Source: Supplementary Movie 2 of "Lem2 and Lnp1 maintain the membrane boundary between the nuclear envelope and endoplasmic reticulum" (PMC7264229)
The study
The authors delete genes for the membrane proteins Lem2 and Lnp1, singly or together, in Schizosaccharomyces pombe, and examine nuclear envelope and ER membranes, growth and the nuclear barrier.

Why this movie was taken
It shows living, growing wild-type cells, for comparison with mutants filmed the same way. Green is GFP-GST-NLS, a fluorescent protein carrying a nuclear localization signal, used to follow the nuclear barrier. Magenta is two markers in one colour: Ish1-mCherry (nuclear envelope) and Atb2-mCherry (used to see the mitotic spindle). There is one panel. Images were taken every 5 min; each is a maximum-intensity projection of optical sections 1 µm apart, denoised and deconvolved. The printed clock (read as h:min:s) runs from 00:00:00 to 05:20:00. Scale bar 10 µm.

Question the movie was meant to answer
In wild-type cells, how is the green nuclear protein distributed between nucleus and cytoplasm over time, in interphase and in mitosis, and does this change?

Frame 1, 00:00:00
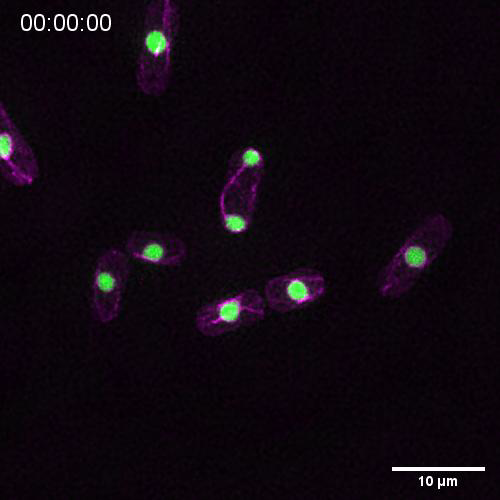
Fission yeast divides its chromosomes inside an unbroken nuclear envelope, so the barrier between nucleus and cytoplasm has to survive while the membrane is stretched and split in two. GFP-GST-NLS tests this: importins carry it in through nuclear pores, and the fusion is probably bulky enough (GST dimerizes) to leak back only slowly. A high nuclear-to-cytoplasmic ratio therefore reports both active import and a sealed envelope; a rupture would let GFP spill into the cytoplasm. Ish1 marks the envelope, and Atb2, an α-tubulin, marks microtubules. These wild-type cells set the baseline for mutants lacking Lem2 and Lnp1.

At the start the barrier looks intact in every cell, with GFP concentrated in compact nuclei and almost none detectable in the cytoplasm. Most cells are in interphase, with one roughly central, round nucleus and microtubule bundles running along the cell's long axis, often touching the nucleus. One cell is in late anaphase: its two smaller daughter nuclei have reached opposite ends, joined by a long, bowed strand that is probably the elongated spindle, perhaps with the stretched envelope around it, since both markers share a channel. Both daughters are already full of GFP, so this nucleus has apparently divided without lasting loss of its contents, although its earlier mitosis was not filmed.

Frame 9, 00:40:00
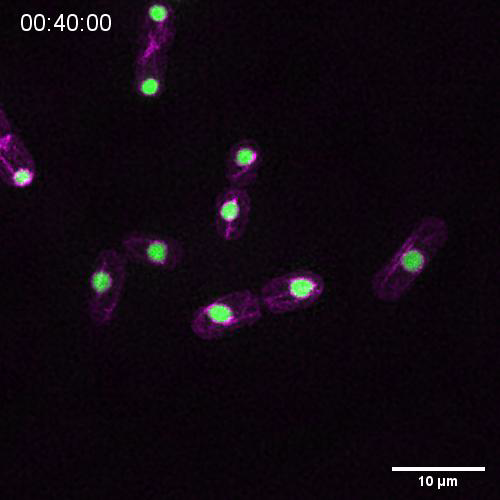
The nuclear barrier holds through a complete closed mitosis. In the uppermost cell, interphase microtubules give way to a short spindle bar within the GFP-filled nucleus by 00:10–00:15. By 00:25 the spindle has lengthened along the cell axis and drawn the nucleus into a dumbbell. By 00:30 two round daughters sit near opposite ends, about 8 µm apart and still joined by a straight strand that is gone by 00:35. GFP fills both lobes and then both daughters, with no visible rise in the cytoplasm, so the envelope probably stays sealed as it stretches and pinches apart. A leak much shorter than 5 min could be missed. The cell at the left edge follows about 5–10 min later.

The cell first seen in late anaphase loses its long strand by 00:05, consistent with spindle disassembly. Microtubules then gather at mid-cell, probably the post-anaphase array. In other work this array assembles on the contractile ring, and losing it softens the ring without measurably disturbing its anchoring or cytokinesis (PMC10047812). The daughter nuclei draw together from about 7 to 4.3 µm by 00:30 while the array is still present, so lengthwise interphase bundles are unlikely to be the only cause. By 00:40 a boundary separates two daughter cells and the nuclei are back to about 6 µm apart, each nearer the middle of its own cell, probably through new interphase microtubules.

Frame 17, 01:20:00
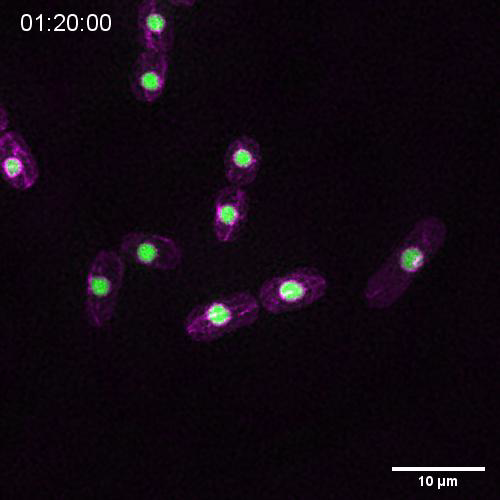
The dividing cells finish splitting and return to interphase with the nuclear barrier intact, while the large cell at the right enters mitosis. In the uppermost cell the daughter nuclei move back from the tips, from about 8 to 5.5 µm apart between 00:40 and 01:05. This starts while the mid-cell microtubule array is still strong and continues as the array fades by about 00:55. A boundary separates the two cells by about 01:05–01:10. The left-edge cell follows the same course, with its own boundary by about 01:20. GFP stays concentrated in all visible daughters with no cytoplasmic rise, so import competence and a sealed envelope persist through mitotic exit.

The large cell has lengthened, mainly at its lower end, to roughly 11.5–12 µm. Its long cytoplasmic microtubules are almost gone by 01:20, and a short bright bar lies in the nucleus, most likely a new spindle built from tubulin imported into the closed nucleus. GFP remains nuclear despite this. Similar streaks over the nuclei of the lower pair are probably interphase bundles overlapping in projection, because those cells still have long cytoplasmic microtubules.

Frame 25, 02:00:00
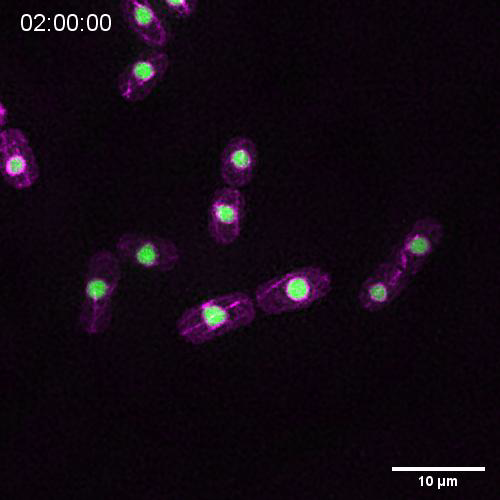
The large cell completes closed mitosis, and its daughter nuclei keep GFP concentrated inside. The spindle spans the nucleus at 01:25. By 01:35 a straight spindle holds the daughters about 6.5 µm apart, probably pushed by sliding of antiparallel microtubules at its midzone. They reach about 9.5 µm at 01:40, when the straight spindle has broken up, leaving a thin strand from one daughter to a mid-cell focus. By 01:45 that strand is gone and the nuclei have jumped back to about 8 µm apart, before lengthwise microtubules return. In other work spindle disassembly comes with a sudden movement of the daughter nuclei toward each other (PMC11148042), so loss of the spindle's push probably explains this first step. The nuclei then drift to about 7 µm by 02:00 as microtubules again reach from mid-cell toward them, before any clear boundary separates the daughters.

GFP is dimmer in this cell's nuclei than in its interphase neighbours, but it was already the dimmest complete nucleus at the start of the movie, well before mitosis. Its two daughters together hold at least as much GFP as the mother nucleus did, and the cytoplasm does not rise, so the dimness does not point to a mitotic leak.

The lower pair keeps round nuclei and long cytoplasmic microtubules, supporting the earlier interphase reading. The other cells also stay in interphase with GFP in their nuclei.

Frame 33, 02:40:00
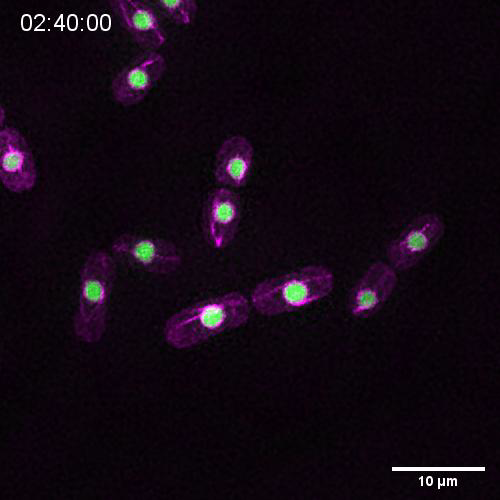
The large cell at the right completes division, and its daughters resume interphase without visible loss of nuclear GFP. A boundary appears between them by about 02:15, and by 02:40 they are clearly separate cells, probably because the septum was completed and its primary layer was then digested. The mid-cell microtubules fade as lengthwise interphase bundles take over. Their nuclei still look dimmer than most neighbours, with no cytoplasmic rise. Because this lineage was already dim before it entered mitosis and its nuclei lost no measurable GFP in dividing, lower reporter expression or a lower starting share is a better explanation than a leak.

No other cell visibly enters mitosis. The lower-left member of the paired cells lengthens by roughly 1 µm, as does the long cell to its left. A streak crosses a paired cell's nucleus at 02:20 but changes by 02:25 while the nucleus stays round, which fits a dynamic interphase bundle. In the small central cells, bundles reorganize between frames and the nuclei shift slightly, probably under microtubule pushing, without spilling GFP.

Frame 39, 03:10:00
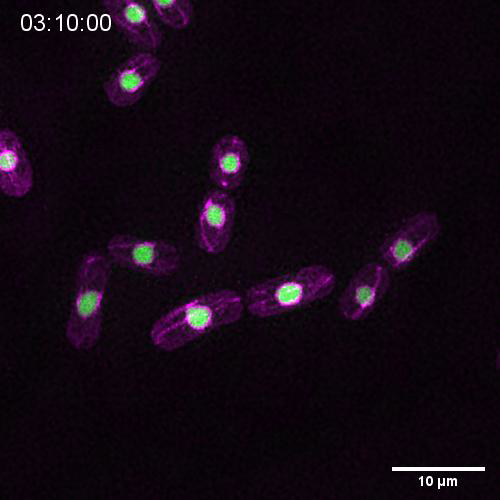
The nuclear barrier holds through steady interphase growth: no cell visibly enters mitosis, and GFP stays concentrated in every visible nucleus without a cytoplasmic rise. The paired cells and the long cell to their left each lengthen by roughly 1 µm, reaching about 10–11 µm, so they are probably in the G2 growth that precedes mitosis. Lengthwise microtubule bundles still run beside their nuclei, and streaks crossing a nucleus do not persist as a spindle.

Microtubules are probably moving and deforming nuclei. In the lower of the recently separated cells at the right, the nucleus shifts from near the outer end to about mid-cell, as expected when bundles push against the cell ends. Its sister's nucleus instead lies off-centre by 03:10, so positioning is still fluctuating. The long left cell's nucleus tapers along a bundle at 02:45 and looks angular at 03:10, yet retains GFP. The envelope apparently tolerates these interphase forces without gross leakage.

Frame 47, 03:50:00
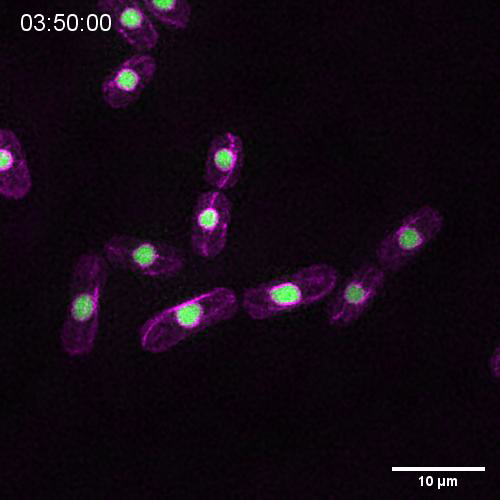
The cells stay in interphase growth, with no spindle visible in any of them, and GFP remains concentrated in every nucleus with no cytoplasmic rise. The paired cells and the long left cell each add a little under 1 µm, reaching roughly 10.5–11.5 µm. They are probably in late G2, nearing the size at which fission yeast usually enters mitosis.

Microtubules appear to keep positioning and deforming the nuclei. The upper cell of the right-hand sister pair moves its off-centre nucleus to mid-cell, mostly by 03:25, and keeps it there, as expected when bundles push against both cell ends. The right paired cell's nucleus is drawn to a point at 03:15 and loses the point by 03:25, but by 03:50 it is stretched again into a blunt oval about 1.5 times as long as wide. Its envelope is bent one way and then another without visible loss of GFP.

The right-hand sisters' nuclei remain relatively dim, but so does that of the long left cell, which favours cell-to-cell differences in reporter level over a mitotic leak.

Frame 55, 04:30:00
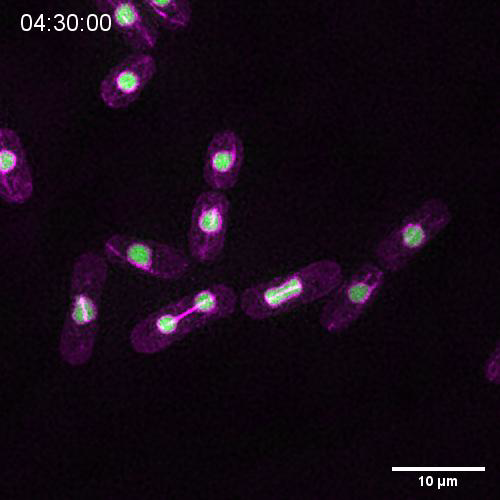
The three longest cells enter closed mitosis almost together, supporting the earlier late-G2 reading. At roughly 11.5–12.5 µm, they have probably reached the size that permits Cdk1 activation. The left paired cell loses its cytoplasmic bundles between 04:10 and 04:15 and has a spindle across its nucleus by 04:25. By 04:30 two round daughters lie about 4.7 µm apart, so anaphase elongation takes only minutes. The right paired cell's spindle lengthens within a stretched nucleus, while the long left cell is earlier, with a short bar and no long cytoplasmic bundles.

GFP fills these nuclei at every stage with no cytoplasmic rise. Little GFP is visible along the thin strand joining the daughters, probably spindle plus narrowed envelope, so nucleoplasm has mostly partitioned into the two ends without detectable leakage.

The shorter cells appear to remain in interphase. Streaks over the lower central cell's nucleus are probably overlapping bundles, since it is only about 7.5 µm long.

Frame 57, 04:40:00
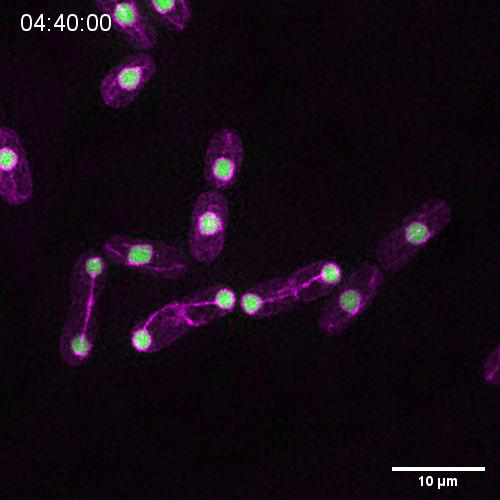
All three mitotic cells pull their nuclei apart without visibly losing GFP-GST-NLS, so the barrier survives the fastest and most extreme stretching. In the left paired cell, the spindle drives the daughters from about 4.7 to 9.4 µm apart by 04:35, roughly 1 µm/min, then separation almost stops as they reach the cell ends. Its bowed strand suggests a spindle still pushing against that limit. The right paired cell reaches about 9 µm by 04:40, as does the long left cell, slightly less far along.

Both paired cells now form branching microtubules at mid-cell, the post-anaphase array, while a thin strand still leads to each daughter. GFP is confined to round daughters and not detectable in the strands, with no cytoplasmic rise. In other work the envelope opens locally at the bridge's middle late in anaphase, and a different nuclear reporter was described as leaking about 10 min after anaphase onset in wild-type cells (PMC11148042). No such loss shows here, so any opening is probably too small, too brief or too well separated from the daughters' contents to empty them.

The lower central cell keeps a round, undivided nucleus despite its streak, still consistent with interphase.

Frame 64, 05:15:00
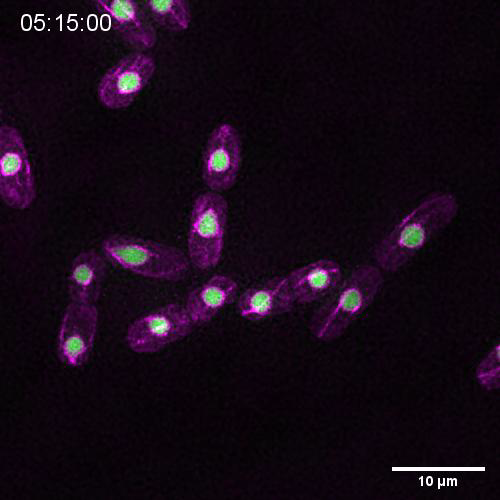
All three dividing cells leave mitosis and become six cells, each with a GFP-filled nucleus. Their strands between daughters break down by 04:45, so spindle disassembly is quick. Microtubules then gather at mid-cell, including in the slightly later long left cell by 04:50, and boundaries are visible in all three by 05:05. By 05:15 the left pair's axis kinks at its boundary, so these daughters are coming apart first. The cytoplasm shows no GFP rise through bridge breakdown, so any opening there is probably brief or sealed off from the nucleoplasm.

The paired cells' daughter nuclei move inward from about 9–10 to 6.5–7 µm apart by 04:55, while the mid-cell arrays are still present. Lengthwise bundles become obvious only afterwards, so the inward step again probably begins with loss of the spindle's push. The long left cell's lower nucleus recentres too, then lies back near the outer tip by 05:15, so positioning is not yet stable.

The interphase cell beside that pair has its nucleus drawn to a point along microtubule bundles by 05:15, again without visible leakage. The right-hand sisters keep lengthening in interphase.

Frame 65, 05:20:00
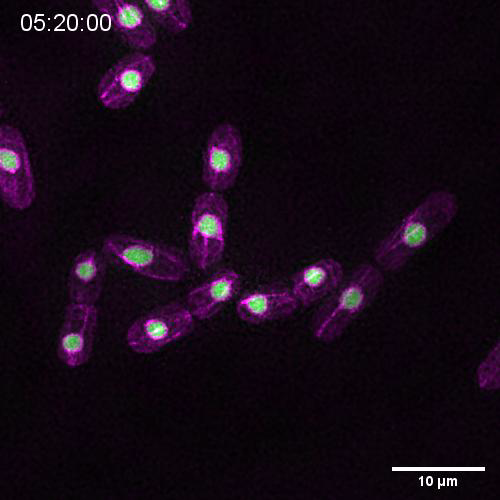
The right paired cell's daughters now come apart while GFP stays sealed in both nuclei. Their shared axis bends by about 25 degrees within 5 min and each shows a rounded new end, as expected if the septum's primary layer gave way and turgor pushed the new ends outward. The left pair, already kinked, now also shows rounded new ends. The long left cell's daughters have a flat boundary between them but still lie in one straight line, so their separation is not yet visible. The cytoplasm shows no GFP rise.

Microtubules keep reshaping nuclei. The lower central cell's pointed nucleus rounds up as several bundles fan from it toward one cell end. The neighbouring tapered nucleus loses its drawn-out point but stays just as elongated, about 3.1 by 1.7 µm. In the left pair, the nuclei lie about 8 µm apart again, partly because one daughter's nucleus shifts outward, so recentring is still fluctuating.

Across the movie, wild-type cells keep GFP-GST-NLS strongly nuclear through interphase and closed mitosis, with no visible loss. This suggests a robust barrier, although brief or small leaks could escape 5-min sampling.

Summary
Fission yeast keeps its nuclear envelope through mitosis, so wild-type cells must sustain nuclear import and a sealed barrier while a spindle stretches the nucleus in two. Seven cells show this. The central cell is already in late anaphase at 00:00; the uppermost cell divides its nucleus at about 00:10–00:30, and the left-edge cell follows about 5–10 min later. The large right-hand cell divides its nucleus at 01:20–01:40, and three long cells do so at 04:15–04:40. Interphase microtubules disappear, a spindle forms inside the GFP-filled nucleus, and daughters reach opposite cell ends within roughly 10–25 min. The spindle then breaks down, mid-cell microtubules appear, and nuclei move inward, mostly before lengthwise bundles return. Boundaries form and most daughters come apart; those of the long left cell are still in line at the end. Between divisions, cells lengthen while microtubule bundles probably push and deform their nuclei. GFP-GST-NLS stays nuclear throughout, consistent with continued import and no gross rupture. How the membrane is remodelled or sealed cannot be seen here.

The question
GFP-GST-NLS is strongly nuclear in interphase and mitosis, and this distribution does not visibly change over 05:20. Cytoplasmic signal stays at about 3% of the nuclear level (median) with no lasting rise in any cell. Interphase nuclei show this at 00:00 and 03:10, a stretched nucleus at 04:30, widely separated daughters at 04:40, and nuclei after division at 05:15–05:20. Summed GFP in each measured pair of daughters is at least that of the mother nucleus. In the double mutant filmed the same way the median is about 11% and some cells exceed 30%, so leaks of that size would have been seen here. Nuclear brightness slips by about 15% over the movie without a cytoplasmic rise, as bleaching or dilution in growing nuclei could cause. The movie answers the question clearly for large, lasting changes and only partly for small or brief ones: sampling is every 5 min, bright nuclei are partly saturated, and processing may hide faint cytoplasmic signal. It cannot by itself show what Lem2 or Lnp1 contribute.

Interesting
First, growth and division size differ between lineages. The central mother divides at about 9.5 µm, versus 11.5–12.5 µm for the later dividers. From 02:00 to 05:20 its daughters grow from roughly 5.5–6.5 to 7.5–9 µm, while the right-hand sisters grow from about 6.3 to 10–10.5 µm. The difference looks real, although tilt could shorten projected lengths. Nutrition, stress or light sensitivity might explain it; tracking many cells in 3D under varied illumination would test this.

Second, the right-hand sisters and long left cell grow well yet have dimmer nuclei. The right-hand mother was already the dimmest complete nucleus at 00:00 and lost no measurable nuclear GFP in mitosis, which argues against a mitotic leak and for differences in expression or dilution by growth. I am moderately confident about excluding a large leak, less about the cause; quantify total GFP per cell in unsaturated 3D images, with bleaching and growth rate.

Third, GFP is undetectable in the strands joining daughters at 04:40, no higher than along interphase microtubule bundles of equal brightness, so the narrow bridge may restrict nucleoplasmic exchange. Other work reports local envelope opening at the bridge and reporter leakage in wild type (PMC11148042), which is not evident here. I am moderately confident about the absence, less about its meaning. Photobleaching one daughter while monitoring the other at short intervals, with a separate envelope marker, would test it.

